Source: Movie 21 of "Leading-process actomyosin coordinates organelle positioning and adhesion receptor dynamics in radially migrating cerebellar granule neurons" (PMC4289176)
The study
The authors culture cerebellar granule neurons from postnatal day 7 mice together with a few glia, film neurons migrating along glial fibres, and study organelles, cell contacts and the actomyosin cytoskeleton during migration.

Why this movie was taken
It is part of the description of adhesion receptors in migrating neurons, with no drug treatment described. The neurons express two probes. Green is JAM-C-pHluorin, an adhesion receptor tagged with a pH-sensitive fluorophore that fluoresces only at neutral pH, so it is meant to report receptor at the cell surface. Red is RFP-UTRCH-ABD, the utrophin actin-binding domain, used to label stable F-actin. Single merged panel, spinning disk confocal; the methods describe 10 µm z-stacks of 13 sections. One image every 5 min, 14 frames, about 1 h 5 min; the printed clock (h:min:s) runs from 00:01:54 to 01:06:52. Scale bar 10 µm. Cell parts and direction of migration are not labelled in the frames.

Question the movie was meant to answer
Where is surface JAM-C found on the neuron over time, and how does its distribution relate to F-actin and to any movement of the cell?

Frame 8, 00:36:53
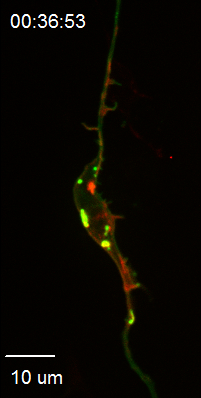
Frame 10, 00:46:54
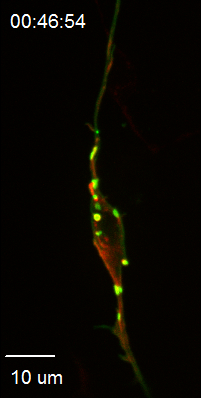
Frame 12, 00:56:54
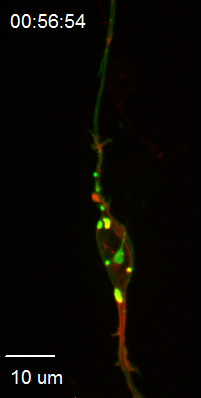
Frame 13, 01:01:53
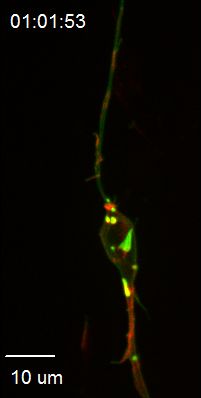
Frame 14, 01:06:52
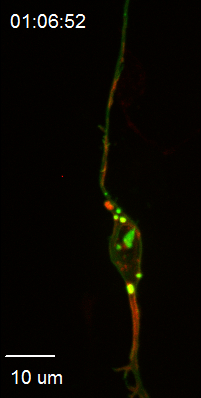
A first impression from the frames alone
A large actin-poor JAM-C body draws out a tail whose tip stays near the flank, then becomes a wedge. Seen: a flank patch in frame 10 is followed by a rounded body over the soma in frame 11. In frame 12 the body has moved forward, with a thin tail running back to the flank. It is a bright wedge in frame 13 and shorter in frame 14. The tip stays near one place on the flank while the body changes shape, and in frame 13 a thin filament seems to continue outside the outline from the tip. It carries little UTRCH-ABD, unlike several compact patches. Established: pHluorin fluoresces in any near-neutral space, so the signal does not prove flat surface membrane. Inference: it could be a surface invagination or tubule still open to the medium, a bulk endocytic compartment that has not acidified, or membrane pulled by an outside contact. This would be a receptor-rich structure different from a substrate patch, and it appears after the main step, when the rear membrane must be taken up or released.

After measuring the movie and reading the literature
Tailed adhesion patch on a migrating neuron's soma
In one migrating cerebellar neuron, a large patch rich in the adhesion receptor JAM-C and poor in stable actin changes from round to tailed to wedge-shaped over the cell body; a similar tailed patch in a second cell of the same paper suggests an ordinary cell-contact plaque, but the film cannot show whether it lies on the surface or is folded inward.

JAM-C is an adhesion receptor that gathers where a migrating granule neuron touches another cell. The main limit comes first: this is one event in one cell, in a single merged panel without z-sections, so whether the body lies on the surface or is folded inward cannot be tested here.

What is seen is real. Over frames 11-14 a large green body, several times brighter than diffuse membrane and mostly unsaturated, lies over the soma. It is round, then has a thin tail, then is a 4.9 µm wedge, then shortens. Its centre moves about 3 µm forward and back, while its rear tip stays about 1 µm inside the right outline and drifts with the soma. The link to the frame 10 patch is not secure, and the outside filament is better read as a spur already present in frame 9. The body is poor in stable actin: 0.10-0.33 against 0.46-0.90 for 15 other large detections in this cell, which are repeated views of fewer plaques; many small puncta are equally poor.

The shape recurs in 1 of 4 other cells. Movie 29 has tapering wedges and a tailed JAM-C body, tailed before drug in Fig 9A. Movie 30 and the Cadm3 movie have no tail, and movie 24 is too coarse to judge.

The paper reports larger JAM-C plaques in the soma, sliding of the soma past adhesions, and draws plaques beneath the soma in its model. Later work from the same laboratory describes large, stable JamC plaques at contacts. I therefore favour a broad contact plaque deformed by the moving soma, at about 60%. Contact, tether and face-on position are inferred.

Several measurements do not help that reading. Low actin sets the body apart from the cell's other large plaques. Its signal nearly doubles between frames 12 and 13 without an exposure change. In a forward model its edge-to-centre profile is nearer a filled ball than a thin sheet, and a flat cisterna matches the sheet, so only a large hollow shell is disfavoured. An open fold or invagination stays at about 20%. A sealed compartment is less likely because the signal does not fall over 15 minutes; the nearest endocytosis study puts clathrin in front of the soma, not at the rear.

The paper prints the body in Figs 8A and 9A without comment; Fig 10 measures FRAP in leading-process adhesions, not here. What is left as new is small: the shape change and low actin of one large soma patch.

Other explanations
1. Surface invagination, fold or tubule still open to the medium (about 20%). For: lies over the soma, tail toward the flank, lasting pHluorin signal, low actin, edge-to-centre profile nearer a filled body than a sheet. Against: no lumen or rim seen; no direct evidence of depth. Cannot be excluded without z-sections.
2. Membrane pulled by, or plaque wrapped round, an unlabelled overlying process (about 12%). For: tail points toward the flank spur; body advances and returns. Against: no such process visible. Overlaps with the best explanation.
3. Sealed, not yet acidified bulk-endocytic compartment (about 5%). For: filled-body-like profile. Against: signal does not fall over 15 min; such compartments usually acidify within minutes (established knowledge, not tested here).
4. Imaging or display artefact (about 3%). Against: four frames, mostly unsaturated, shape absent from red, steady diffuse membrane, also printed in Fig 8A. The size of the f13 brightening could still reflect focus or tilt.

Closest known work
PMC4289176 (source, opened): same movie; soma plaques reported, shape and low actin not. PMC11469462 (opened, passages; nearest outside paper): same laboratory; JamC in CGNs with pH-dependent surface labels forms large, bright, stable plaques at points of contact with other cells. Same: large surface JamC plaques in CGNs. Differs: no tailed or wedge-shaped plaque on a translocating soma in the passages read; its movies were not seen. PMC3062553 (opened, passages): endocytosis of adhesion proteins in migrating neurons, at the dilation in front of the soma; clathrin-coated structures never seen at the cell rear. It does not test clathrin-independent uptake here. PMC11790904 (not opened, title and opening only). Left as new: the tail-to-wedge shape change and low UTRCH-ABD of one large soma patch.

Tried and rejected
Flat interior as proof of a face-on sheet: withdrawn after the forward model. Frame 10 patch as the source of the body: not supported. Uniqueness to this cell: rejected by movie 29. Low actin as unique: rejected for small puncta, kept for objects of 70 px or more in this cell. Global exposure change as the cause of the f13 brightening: rejected; focus or tilt not testable. Orthogonal planes in movies 22 and 24 as a depth test: too coarse and at fixed positions. Movie 29 core level from a check is biased, because the segmentation used an intensity band (85-235); replaced by the fixed box in a check, where frame 13 (155) is higher than later frames (114-131). A check failed on the scale bar; a check areas for movie 29 use an assumed 63 px per 10 µm and sometimes merge neighbours, so I do not rely on them.

